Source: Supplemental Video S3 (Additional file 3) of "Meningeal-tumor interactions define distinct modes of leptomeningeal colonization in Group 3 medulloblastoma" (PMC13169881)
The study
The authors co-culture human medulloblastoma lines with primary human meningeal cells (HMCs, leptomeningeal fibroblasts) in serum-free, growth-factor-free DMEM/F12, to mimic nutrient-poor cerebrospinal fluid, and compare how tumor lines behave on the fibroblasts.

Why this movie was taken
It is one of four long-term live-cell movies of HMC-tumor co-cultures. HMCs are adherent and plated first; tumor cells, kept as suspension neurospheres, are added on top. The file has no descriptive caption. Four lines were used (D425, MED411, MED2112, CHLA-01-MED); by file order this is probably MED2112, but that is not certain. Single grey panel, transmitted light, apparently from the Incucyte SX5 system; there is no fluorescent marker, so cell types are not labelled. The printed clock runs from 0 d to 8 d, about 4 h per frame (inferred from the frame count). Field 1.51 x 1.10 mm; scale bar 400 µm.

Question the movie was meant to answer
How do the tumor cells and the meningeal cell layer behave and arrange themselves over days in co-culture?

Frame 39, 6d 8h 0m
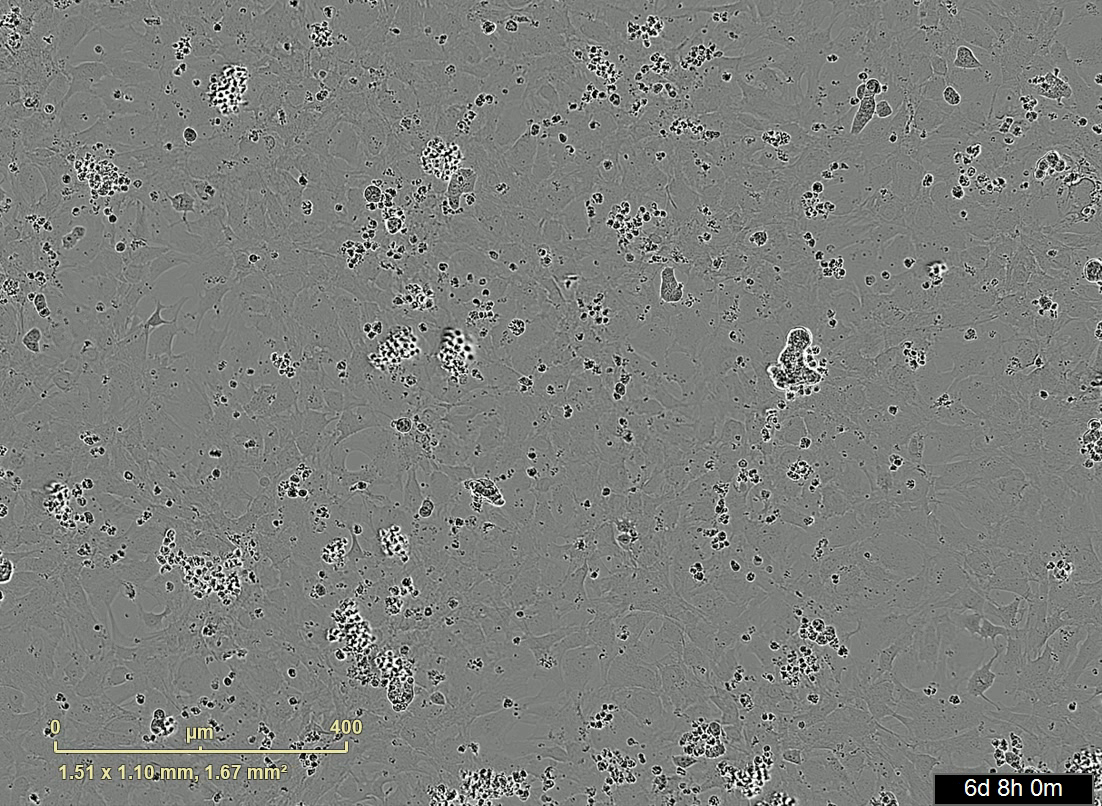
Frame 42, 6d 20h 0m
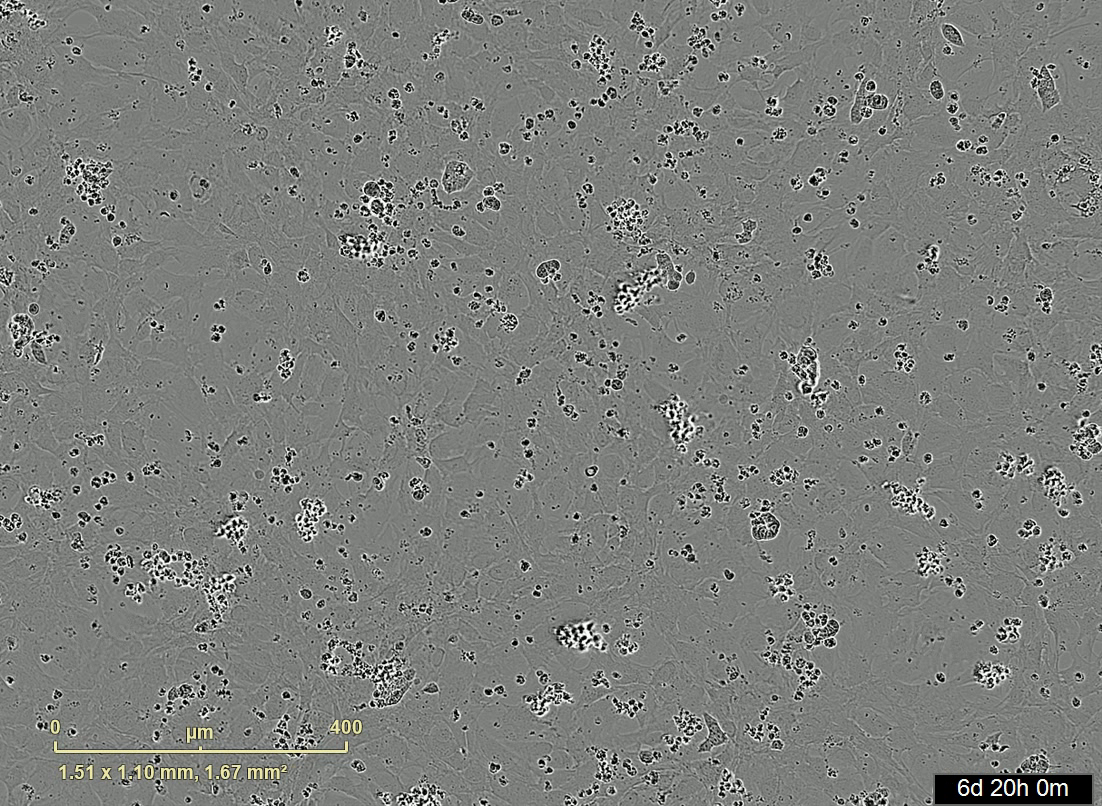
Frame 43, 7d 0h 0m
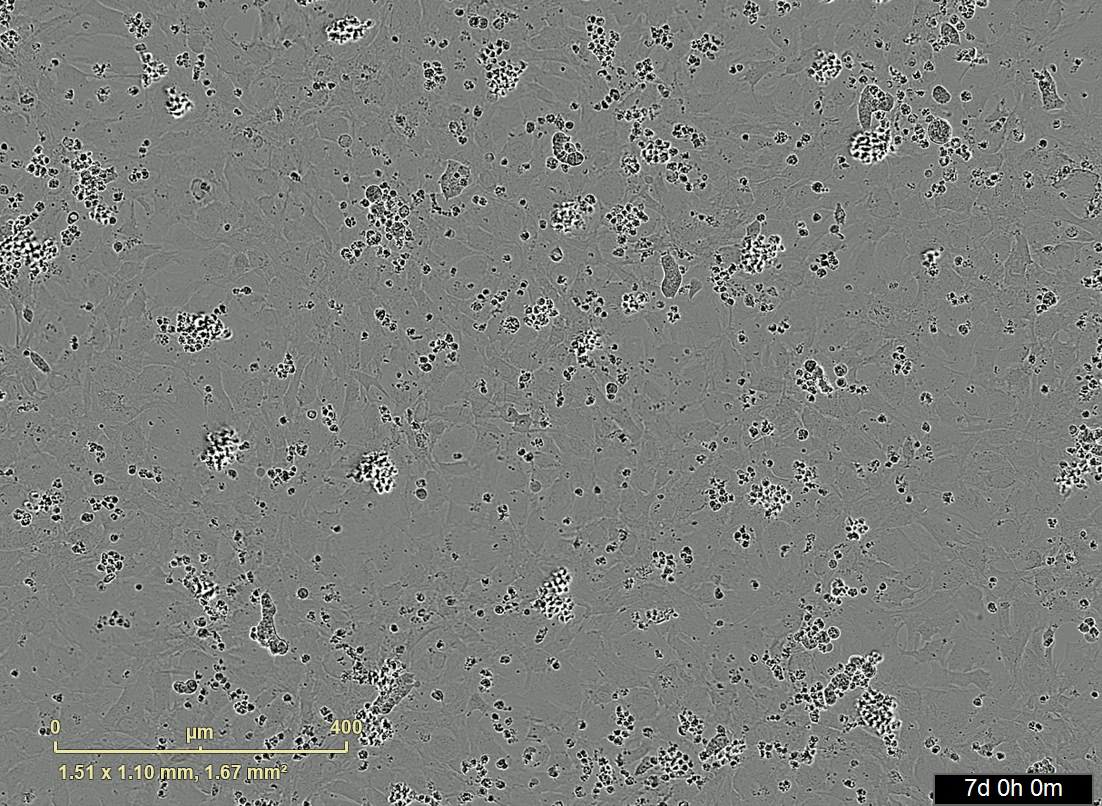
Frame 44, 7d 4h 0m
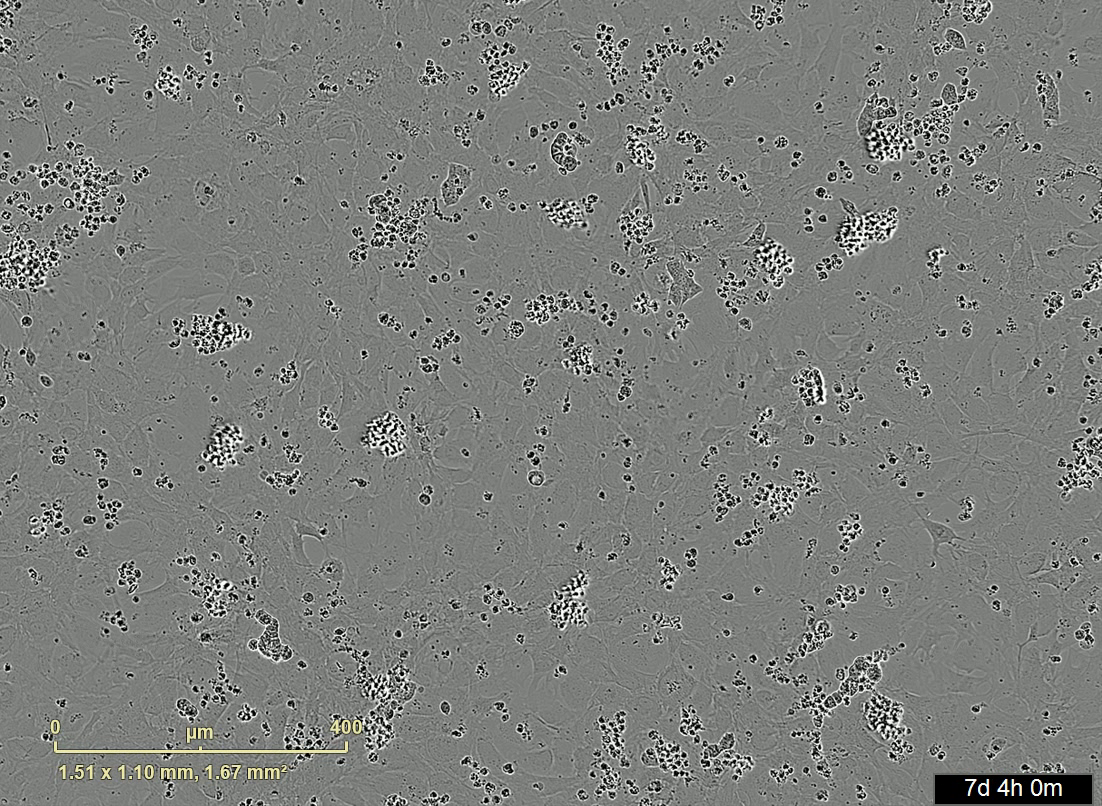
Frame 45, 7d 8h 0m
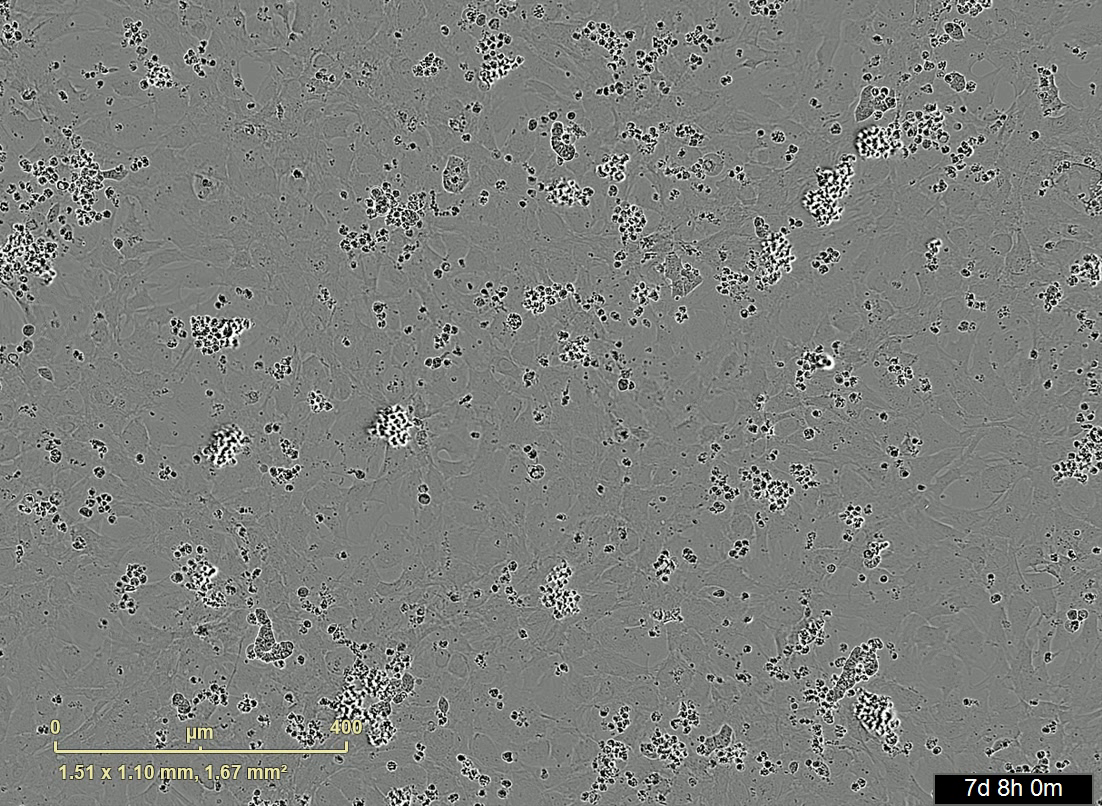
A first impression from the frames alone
A rare class of low, finely granular, cornered bodies holds position while loose heaps leave, and cycles between spread and rounded shapes. Seen: from about 5 d 20 h a few bodies of roughly 45-60 µm show fine, even texture, little refractile halo and no clear internal cell outlines. They gain straight sides and pointed corners (clear at 6 d 12 h and 7 d 4 h), round to a lens at 7 d 12 h and become waisted by 8 d. Some stay put while neighbouring heaps are swept away at 6 d 20 h and 7 d 0 h. Established: corners and straight edges suggest discrete adhesions under contractile tension. Inference: these could be tumor clusters that reversibly wet the fibroblast layer, an early colonisation-like state. They could also be tumor clusters wrapped by fibroblasts, or a single giant, fused or contracted fibroblast. The missing cell outlines leave all of these open.

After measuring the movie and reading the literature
Some compact clusters flatten and partly round up
In one unlabelled co-culture of childhood brain-tumor cells on meningeal fibroblasts, 3 of 4 outlined smooth-edged bodies, probably tumor clusters, spread into flatter, cornered or pointed shapes and later drew partly back in, but only 1 of the 4 returned to nearly its starting round shape.

What could not be tested comes first. The movie has no label, and no fibroblast-only movie or wash assay is available, so what the bodies are and what moves them remain inference.

What is seen is narrower than first claimed. Most clusters in this well are compact for two to three days, and many then loosen into heaps. A minority keep a smooth outline and become flatter and cornered. I outlined four, in one movie. Three of four spread and later became smaller or rounder. A went from 1041 to 2207 µm2 and down to 1144; B from about 600 to 1403, 891 and 1830; C1 from aspect ratio 1.29 to 2.12 and back to 1.26. Only C1 came nearly back to its starting form. C2 hardly changed. B never regained its starting size, and A's sharp fall is probably partly a split, because a separate round body appears beside it. So this is flattening and partial rounding, with some joining and splitting, and not a shown cycle.

Holding position has limited support. At frames 42-43, 24 of 56 high-contrast objects were lost; across it A overlapped itself 0.57 and B 0.54, and C1 and C2 were seen by eye. In quiet intervals the bodies were no more stationary than heaps, and only survivors were outlined. Losses at frames 38-39 coincide with a field jump. The bodies also appear earlier (B tapered at frame 24) and are less rare than stated.

On identity, one of four bodies, B, was followed back to a round compact cluster. Fig. 4C for MED2112 shows synaptophysin-positive, many-nucleated patches with corners. Tumor clusters are therefore most likely, but that this movie is MED2112 is inferred from file order and Fig. S3, vimentin signal overlies the same patches, and mixed clusters remain possible. Sampled frames of three other movies gave no clear example, which was not a count.

The source, the only paper opened, reports compact adherent nodular clusters and pictures the static form, and asks whether plasticity exists. What is left as new is the partial shape change over time. Spreading and contractile rounding of clusters are known elsewhere from abstracts only. The adhesion, tension and early-colonisation readings are untested, and interest is modest.

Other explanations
1. Mixed cluster with fibroblasts inside or around it: about 18%. For: straight edges, spread part beside loose cells at f30-32, vimentin signal over patches in Fig. 4C. Against: those patches are synaptophysin-positive. 2. Single giant, fused or contracted fibroblast: about 10%. For: no cell outlines; C1 and C2 are small enough to be one or a few cells. Against: B's origin; no clear equivalents in sampled frames of other movies. 3. Artefact of focus or stage: about 2%. Against: bodies change shape while neighbours stay sharp; field jumps explain displacement only. For mechanism: passive pulling by the fibroblast layer, or joining and splitting of pieces (likely part of A's f45-46 change), cannot be separated from active spreading and rounding. Low drag of flat bodies could explain staying at f42-43 without special adhesion.

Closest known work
Nearest paper opened: PMC13169881, the source. Same: compact tumor clusters adherent to fibroblasts, cornered patches pictured in Fig. 4C. Left as new: flattening and partial rounding over time in 3 of 4 bodies. No other paper was opened, so the following are leads from abstract openings only: PMC12442610 (active wetting of breast cancer spheroids), PMC11908352 (active wetting in epithelial tissue), PMC10008632 (contractile smooth muscle clusters), PMC1397876 and PMC12110144 (spheroid disaggregation or mesothelial clearance), PMC7986745 (medulloblastoma nodules in gels). All differ in cell type or lack a meningeal fibroblast layer.

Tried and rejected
Global registration gave no usable peak, so positions are raw. Threshold segmentation missed the flat parts. Two watershed runs printed no numbers; rerun on crops. Fine texture did not separate bodies by number (SD 27-60), so the class rests on the eye. Holding position better than heaps in general: not supported in quiet intervals. Regular cycling: not supported; C2 barely changes and B never returns to its starting size. Counting f38-39 losses as washing: rejected, a field jump contributes.

